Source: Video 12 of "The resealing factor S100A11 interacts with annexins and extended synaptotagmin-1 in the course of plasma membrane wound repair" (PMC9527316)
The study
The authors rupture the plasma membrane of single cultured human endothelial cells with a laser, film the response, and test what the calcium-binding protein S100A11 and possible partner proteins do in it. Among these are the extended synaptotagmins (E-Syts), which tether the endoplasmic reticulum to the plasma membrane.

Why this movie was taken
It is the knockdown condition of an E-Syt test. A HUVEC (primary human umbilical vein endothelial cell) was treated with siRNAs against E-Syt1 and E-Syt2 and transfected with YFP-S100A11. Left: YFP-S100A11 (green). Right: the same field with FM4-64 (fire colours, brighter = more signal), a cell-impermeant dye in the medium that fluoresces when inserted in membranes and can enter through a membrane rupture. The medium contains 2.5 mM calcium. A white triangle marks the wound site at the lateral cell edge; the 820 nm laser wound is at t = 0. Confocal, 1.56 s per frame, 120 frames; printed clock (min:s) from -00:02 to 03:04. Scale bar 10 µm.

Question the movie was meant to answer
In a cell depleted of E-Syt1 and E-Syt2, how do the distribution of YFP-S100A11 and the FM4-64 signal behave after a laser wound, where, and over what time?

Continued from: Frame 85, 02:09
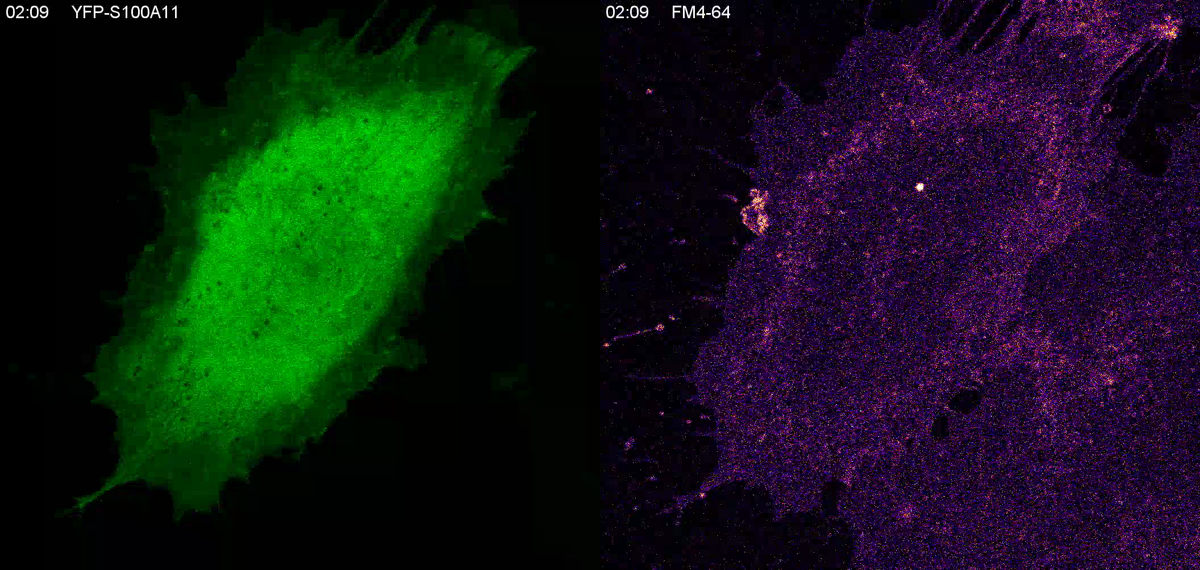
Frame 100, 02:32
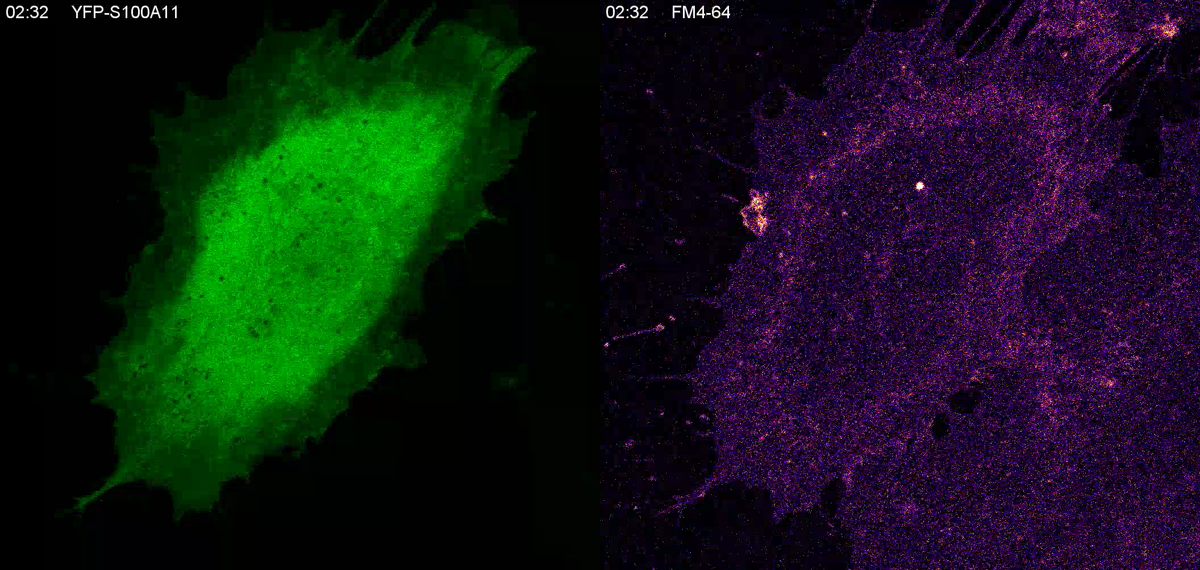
The wounded cell remains stable through 152 seconds, with no second repair response. The FM4-64-labelled loops stay at the torn edge, and nothing visibly leaves them while the adjacent cytoplasm gains no dye. This is still what a resealed membrane would show, with damaged membrane left attached outside. YFP-S100A11 stays diffuse and forms no focus at the wound border, so the only clear recruitment remains the brief episode in the first ten seconds.

A few small FM4-64 puncta stand out in the lamella and along the wound-facing side of the body. One brightens from about 02:10, at nearly the place where a punctum was visible from 00:03 to about 00:48, and another beside the loops has been there almost throughout. They may be endocytic vesicles formed from dye-labelled plasma membrane, or anchored structures that move in and out of the optical section. Their number is small, none is seen leaving the wound, and they carry no matching YFP-S100A11 enrichment. The YFP-rich body no longer changes appreciably in extent.

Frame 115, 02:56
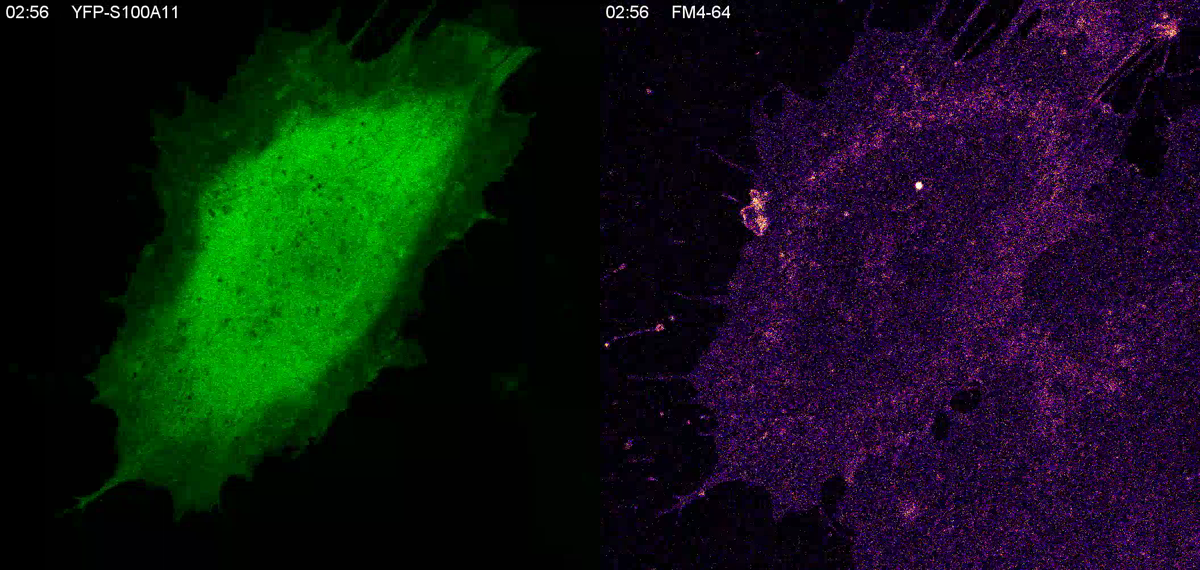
The wounded cell does not visibly change state between 152 and 176 seconds. The FM4-64-labelled loops stay attached at the torn edge, with hollow outlines and steady brightness, and the cytoplasm behind them gains no dye. Nearly three minutes of confinement is what a resealed membrane would show, with damaged membrane left outside and neither shed nor taken in. YFP-S100A11 remains diffuse in the cell body and forms no focus or rim at the wound border, so the brief recruitment at about 3 to 7 seconds is still its only clear response there.

The few FM4-64 puncta in the inner lamella stay nearly in place and do not multiply, which weakens the idea of active endocytic traffic from the wound. The YFP-rich body has almost stopped drawing in. This cell therefore probably closed its wound despite the E-Syt siRNAs, but whether their loss shortened S100A11 retention needs control cells and a check of the knockdown.

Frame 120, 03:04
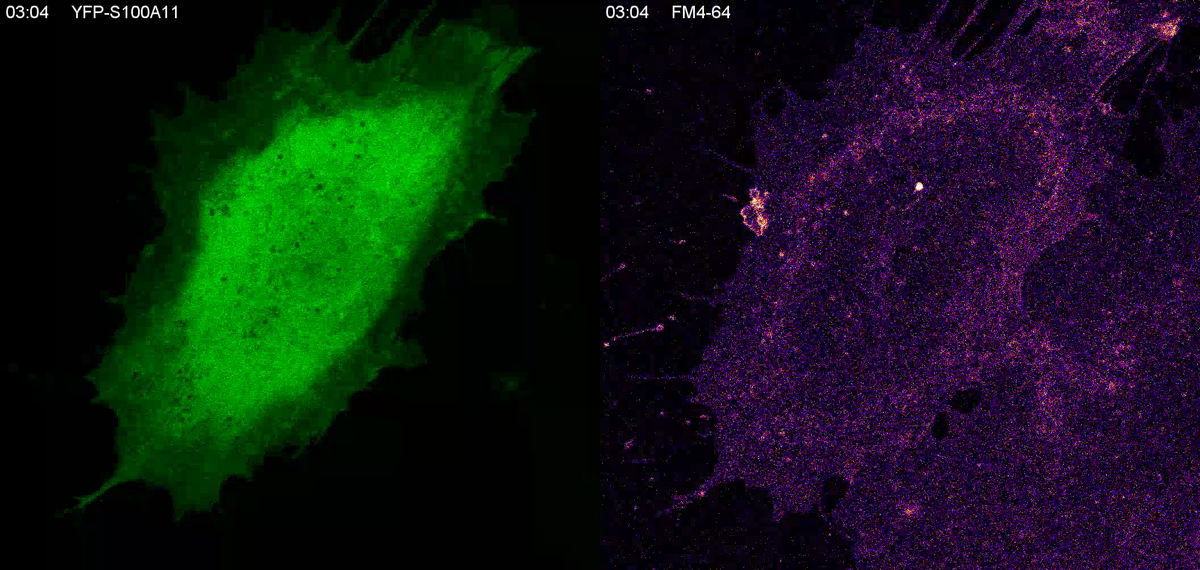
The wounded cell ends the recording in the same settled state, with no new response between 176 and 184 seconds. The FM4-64-labelled loops remain attached at the torn edge and the cytoplasm behind them gains no dye. YFP-S100A11 stays diffuse, with no focus or rim at the wound border and organelle shadows still distinct. Small variations in dye along the inner lamella and the neighbouring cell contact come and go between frames, so they show no membrane traffic.

Over the whole movie, a lobe of lamella loses its cytosol and fills with dye within seconds, a weak haze behind it fades within about 20 seconds, and the dye-labelled loops then stay nearly steady. S100A11 gathers at the new border only briefly, from about 3 to 7 seconds. The simplest explanation is that the breach closed early and falling local calcium released S100A11, leaving damaged membrane outside. The later spreading of lamella beside the loops fits a recovered edge. In this cell, E-Syt siRNA treatment therefore did not cause visible unchecked dye entry. Whether it weakened or shortened S100A11 recruitment, or slowed closure, cannot be decided without matched controls and confirmed depletion.

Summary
A torn plasma membrane lets in calcium, which recruits S100A11 to damaged membrane until the breach closes and calcium falls. Annexins are known partners, but an S100A11 mutant defective in annexin binding was also reported to rescue repair (PMC10988696). Before wounding, YFP-S100A11 was diffuse and FM4-64 weakly outlined the cell surface. By 00:01 a lobe of lamella at the tear had lost its YFP and filled with dye. YFP rose broadly in the flanking lamella and slightly in the wound-facing body, then subsided by about 00:10. S100A11 formed a line on the new cytoplasmic border at 00:03, peaked as a small focus at 00:06, had largely gone by 00:09 and did not return there. Dye in the lobe became a looped patch, about 12 by 7 µm, that stayed nearly steady to 03:04. A weak dye haze within about 10 µm of it faded by about 00:20. Early resealing followed by a fall in calcium probably explains these results, although calcium was not measured. The YFP-rich body narrowed mainly in the first 20 seconds, and the lamella beside the wound later spread outward by 2 to 4 µm around the unshed loops.

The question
Partly answered. After E-Syt1/E-Syt2 siRNA treatment, YFP-S100A11 still reached the wound border, but only as a small, brief line and focus (00:03–00:07, peak 00:06). FM4-64 rose in the torn lobe within seconds, with slight, short-lived dye signal behind it, and then stayed local. The dye plateau supports resealing but is indirect. In another movie of the study (Video 5: an S100A11-knockout cell expressing YFP-S100A11, without E-Syt siRNA), recruitment was also transient but covered about ten times more area, rose well above the cell body and stayed above half-maximum for roughly 8 seconds, against 3 to 5 here. That difference agrees with the authors' conclusion that E-Syt knockdown attenuates recruitment. It is one cell against one cell, with different genotype and wound. If depletion worked, these E-Syts are not strictly required for initial arrival or, in this cell, for limiting dye entry. Whether their loss weakens recruitment or slows closure needs matched cells and confirmed knockdown.

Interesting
1. The hollow FM4-64 loops sit where the lamellar lobe lost its cytosol, lie outside the brief S100A11 border and persist for three minutes. The cell may have sealed behind the ruptured lobe and abandoned its membrane. Persistence and loss of YFP are certain, the sealing position moderately so. Correlative electron microscopy, a second cytosolic marker, ESCRT-III markers and longer imaging would test this.

2. The lamella beside the loops spreads outward by 2 to 4 µm, mostly from about 00:20 to 01:20, then shows a weak YFP line at its margin (about 01:35–01:53) as part of it retracts. This looks like actin-driven regrowth with a ruffle. The movement is clear, but a link to repair is uncertain: small gaps at the neighbour contact also close within about 35 seconds, and pre-wound motility was hardly filmed. Actin imaging, unwounded cells and longer baselines would help.

3. A bright FM4-64 spot over the cell body, roughly 20 µm from the tear, is absent at 00:00, first appears at 00:01, brightens for about 15 seconds and then stays nearly fixed. Its onset coincides with wounding, so it could be a second small lesion or an exocytic or anchored vesicle; settled debris is also possible. The timing is clear, the meaning very uncertain. Z-stacks, calcium imaging, dye washout and mock irradiation outside cells could distinguish these.

